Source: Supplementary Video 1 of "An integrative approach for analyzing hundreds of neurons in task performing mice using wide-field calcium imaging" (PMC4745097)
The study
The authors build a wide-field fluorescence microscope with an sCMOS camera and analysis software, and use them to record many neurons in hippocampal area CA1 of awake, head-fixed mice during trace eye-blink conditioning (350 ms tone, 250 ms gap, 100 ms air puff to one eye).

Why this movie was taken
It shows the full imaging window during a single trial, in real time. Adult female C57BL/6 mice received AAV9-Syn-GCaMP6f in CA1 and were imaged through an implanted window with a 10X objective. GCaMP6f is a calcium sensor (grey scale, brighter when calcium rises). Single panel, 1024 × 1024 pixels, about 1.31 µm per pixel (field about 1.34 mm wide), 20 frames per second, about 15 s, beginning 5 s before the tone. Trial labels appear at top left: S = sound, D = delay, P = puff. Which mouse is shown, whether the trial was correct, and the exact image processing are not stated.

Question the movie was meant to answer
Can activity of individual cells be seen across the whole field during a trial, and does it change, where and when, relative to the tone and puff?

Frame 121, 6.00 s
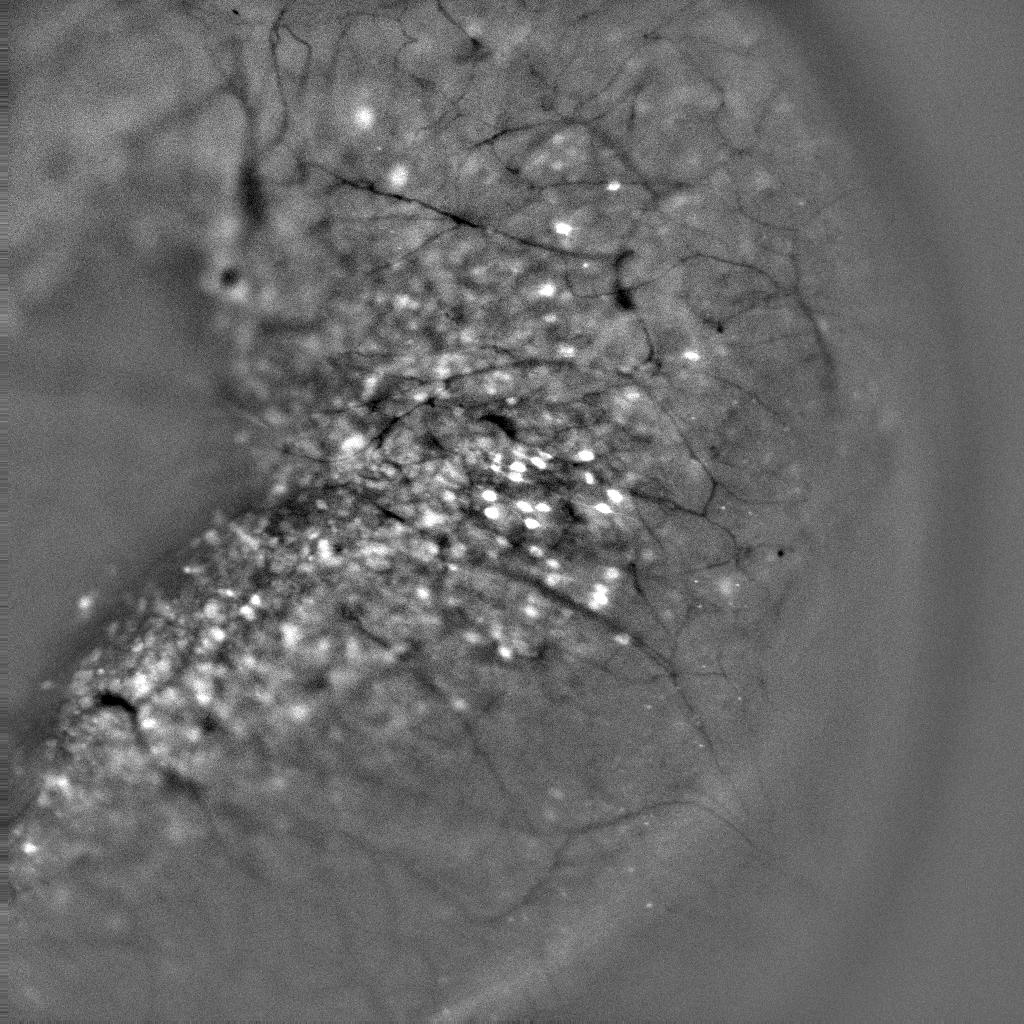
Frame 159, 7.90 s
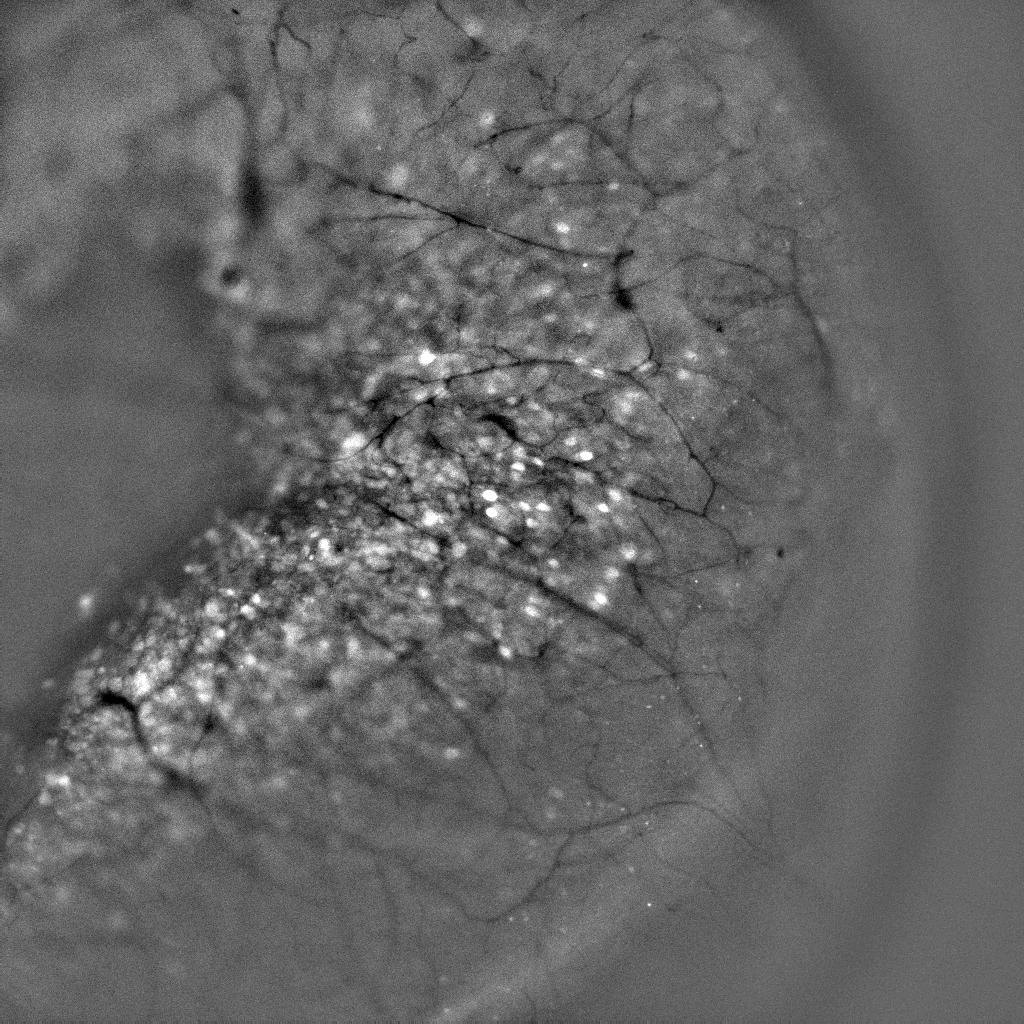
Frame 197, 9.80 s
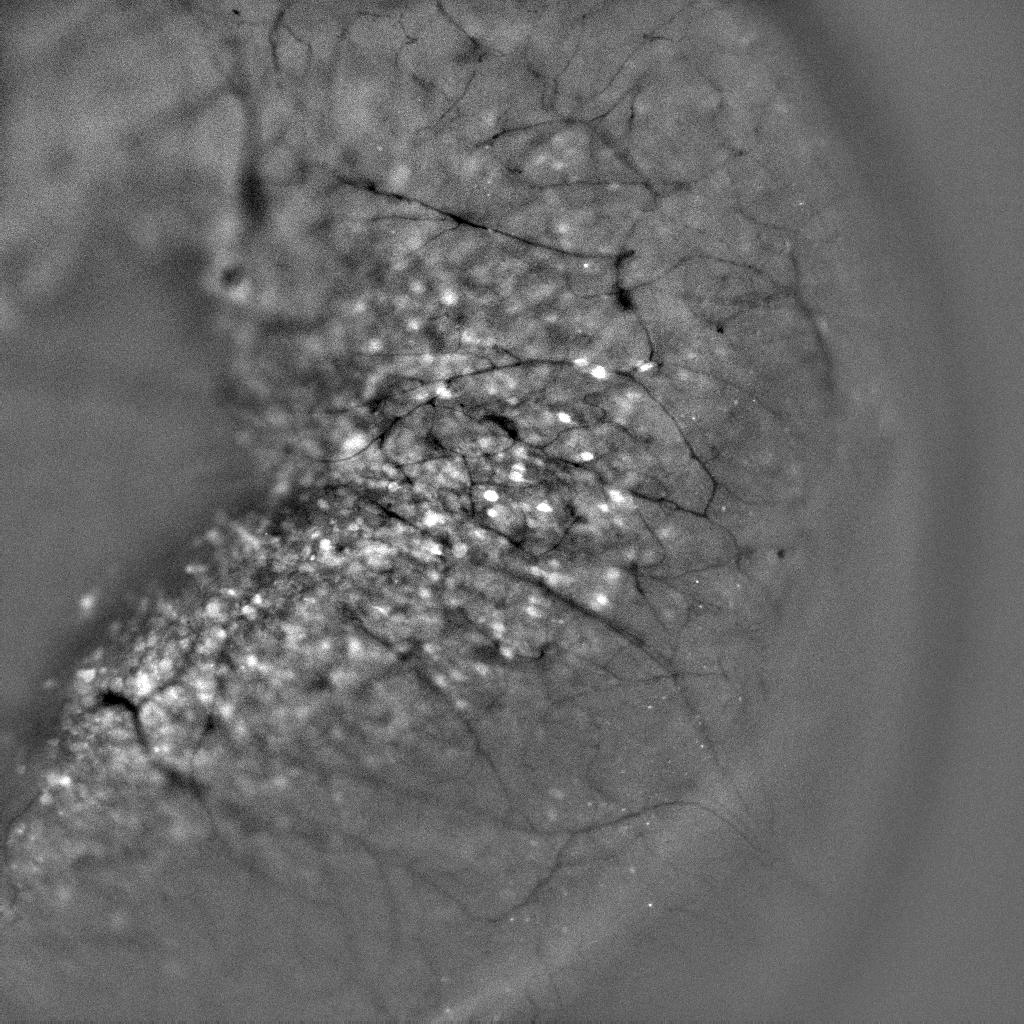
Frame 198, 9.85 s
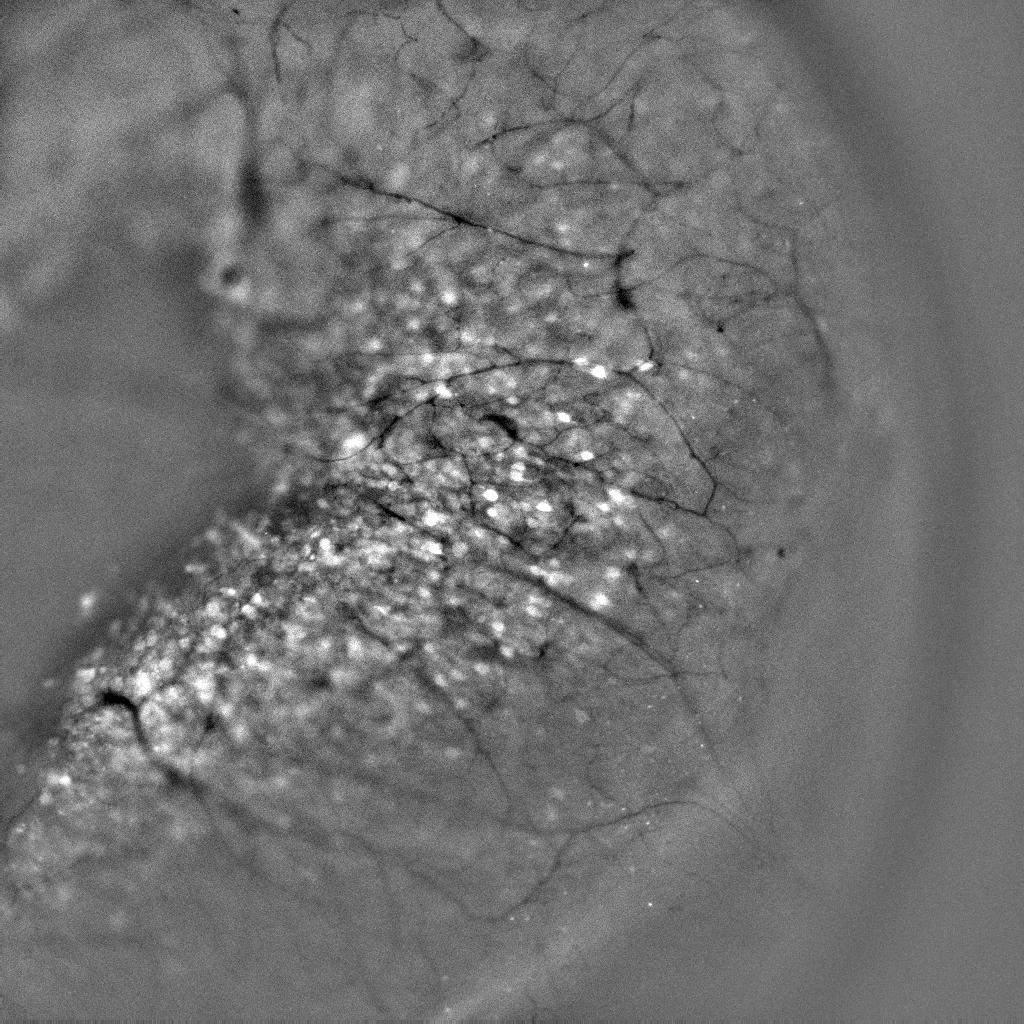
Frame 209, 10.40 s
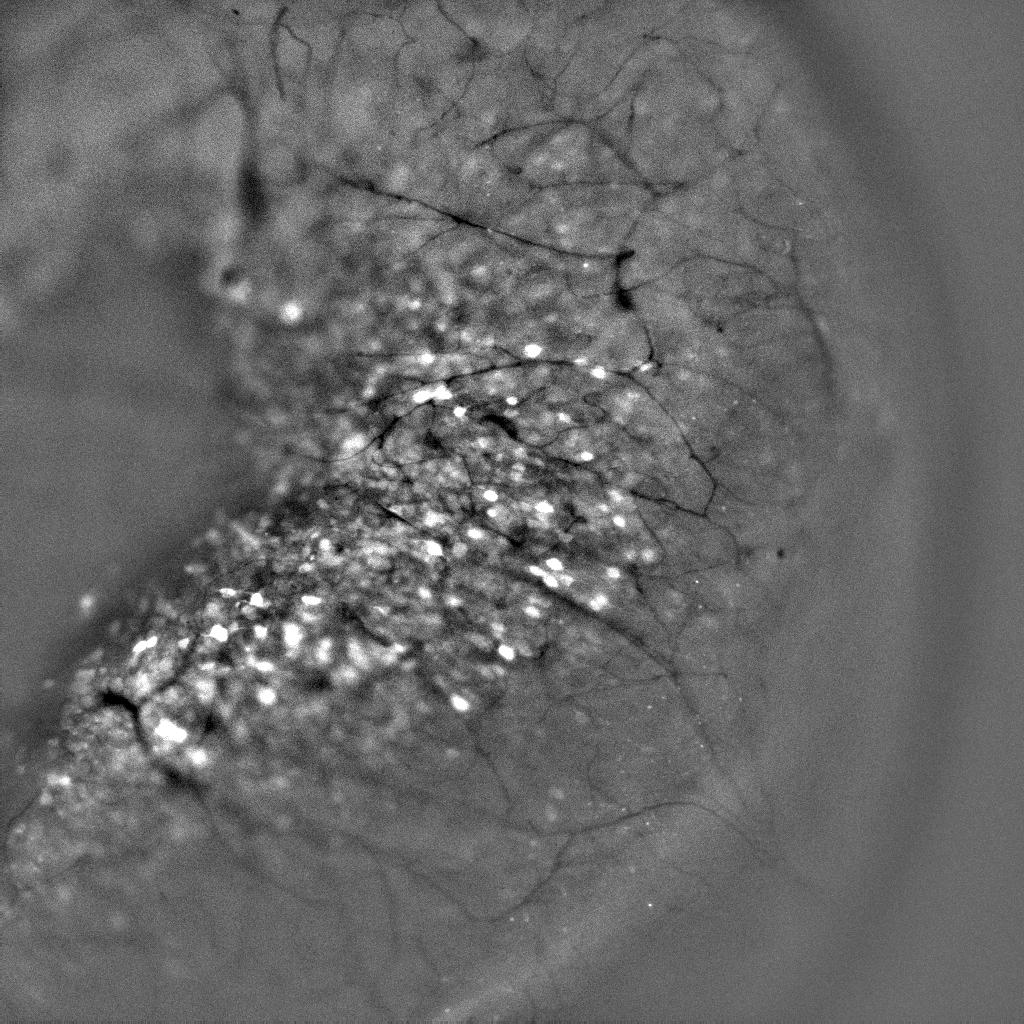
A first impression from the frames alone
One neuron recruited with the tone stays bright to the end of the movie, about 9 s after the puff. A soma inconspicuous at 0.00-5.10 s is bright with the cluster at 5.55 s. It looks strongest around 8.1-8.6 s, after most cluster members have dimmed, and still stands out at 9.80, 12.00, 13.25 and 15.00 s. A single burst reported by GCaMP6f should decay far sooner. The cell must therefore keep firing, be re-excited (including by the volleys), or have shifted to a high-calcium state. The notes describe unequal decay but not a member that apparently never returns to its pre-tone level. Persistent firing would be a candidate substrate for holding a trace, although it greatly outlasts the tone-puff gap.

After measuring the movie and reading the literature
Neuron's long glow is clipped, overlapping calcium transients
A hippocampal neuron that seems to switch on with the tone and stay on for nine seconds shows, in its unclipped pixels, a tone response that partly fades, a second rise about 2.6 s later and a slow decline, which the overexposed display hides.

Two tests this claim would need cannot be run: spiking was not recorded, and the raw unclipped data are not supplied. What follows concerns one cell in one trial, with one partial view of it in another.

The soma at (490,495) joins the tone group and is the same object to the end. It stays well above its pre-tone level at 15 s: core 162 against 69±3. In a clipped survey of 398 putative somata it was the only one of 25 tone responders that never fell below half its tone step. So the visual impression is partly right.

The constancy is mostly display clipping. After the tone about 36-71% of core pixels sit at white. Dimmer pixels of the same soma rise with the tone, fade, rise again near 7.7-8.3 s, then decline. This dip and second rise is seen in 12 of 12 radius-by-direction groups of never-clipped pixels, and the bright area shrinks from 134 to 83 px and re-expands to 166. Only 1 of 12 hand-measured cells rises then (+43.4±1.2); the other 11 are still falling, so this is not a change in lamp, focus or scaling. The reader's "strongest around 8.1-8.6 s" is this second event. None of 3 later volleys leaves a lasting step. The cell also responded to the 1.75 s volley and recovered.

Measurements against me: the rim exaggerates fading. It puts 33% of the tone step at the dip where the clipped core puts 95%; the two agree in barely clipped cells K and L but not in clipped D and E. A clipping-aware fit gives an intermediate fall, 256 to 165. The final decay is slow (3.3-9 s depending on method). Continuous firing at a varying rate is therefore unlikely, not excluded.

In Supplementary Video 3, another trial, the visible lower part of the soma starts bright, fades with no tone, steps modestly at the tone and falls to its lowest values by 12-15 s: 0 of 1 trials with a tone latch. High fluorescence here needs no tone and is reversible.

The source paper already reports summation in single cells and delayed peaks, and plots slow repeated transients, including ones after the tone (Figs 2-4, SFigure 1). Fig. 1, Fig. 5 and SFigure 2 add nothing on duration. Related work I opened scores event rising phases or argues against persistent tone maintenance in CA1. What is left is a caution: judge plateaus from unclipped pixels. That the rises are bursts, and why decay is slow, is inference.

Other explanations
Continuous tone-latched plateau firing: about 5%. For: core never returns by 15 s; 1 of 25 responders by the clipped survey. Against: partial fall then discrete second rise, then mostly monotonic decline; 0 of 1 other trial. Firing at a varying rate without a full stop is not excluded because dip depth is uncertain.

Held up by the 9.85, 11.7 and 12.0 s volleys: about 2%. Against: 0 of 3 gave a lasting step.

Low-rate firing stretching the second decay, as an addition to the best explanation: about 30%; untestable in clipped 8-bit video.

Rim dip caused by neighbours fading: under 5%. Neighbour light may deepen it, but the second rise appears on every measured side and bright area re-expands.

Different neighbour at late times: under 3%; centroid constant.

Damaged, chronically bright cell: about 3%; low before the tone and recovers in the other trial.

Focus or motion: under 2%; shifts ≤1 px and 11 of 12 measured cells fall while this one rises.

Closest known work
Nearest, opened: PMC4745097, the source. Same: summating slow transients and delayed peaks in single CA1 cells in this task. Different: this cell is not named. Left as new: only that this movie's apparent plateau is clipped summation, a display caution.

PMC8064758 (passages opened): same paradigm; counts rising phases of calcium events, so slow decay is not scored as activity.

PMC10875141 (passages opened): sustained CA1 rise after shock, and argues against persistent tone maintenance; bulk signal, fear conditioning.

PMC3964823, PMC6608968 (abstracts only): sequences bridging stimuli, and cells active in the trace period.

PMC7072216, PMC8009666, PMC10062487 (abstracts only): CA1 persistent firing in vitro, two of the three stating cholinergic activation; a possible mechanism only if latching were shown.

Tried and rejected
Core trace as a measure of plateau (mostly at 255). Rim trace as a linear amplitude (rejected after a check: agrees with core in barely clipped K and L, but falls too far in clipped D and E). Censored Gaussian (support only: noisy above 200, neighbour-contaminated in D and E). Free-baseline fit to the first decay (did not converge; the fixed-baseline rim tau of 1.04 s is likely too short). Volley maintenance (0 of 3). Neighbour swap (centroid constant). Supplementary Video 3 as a same-trial copy (median frame correlation 0.13, against 0.83 for Video 2).

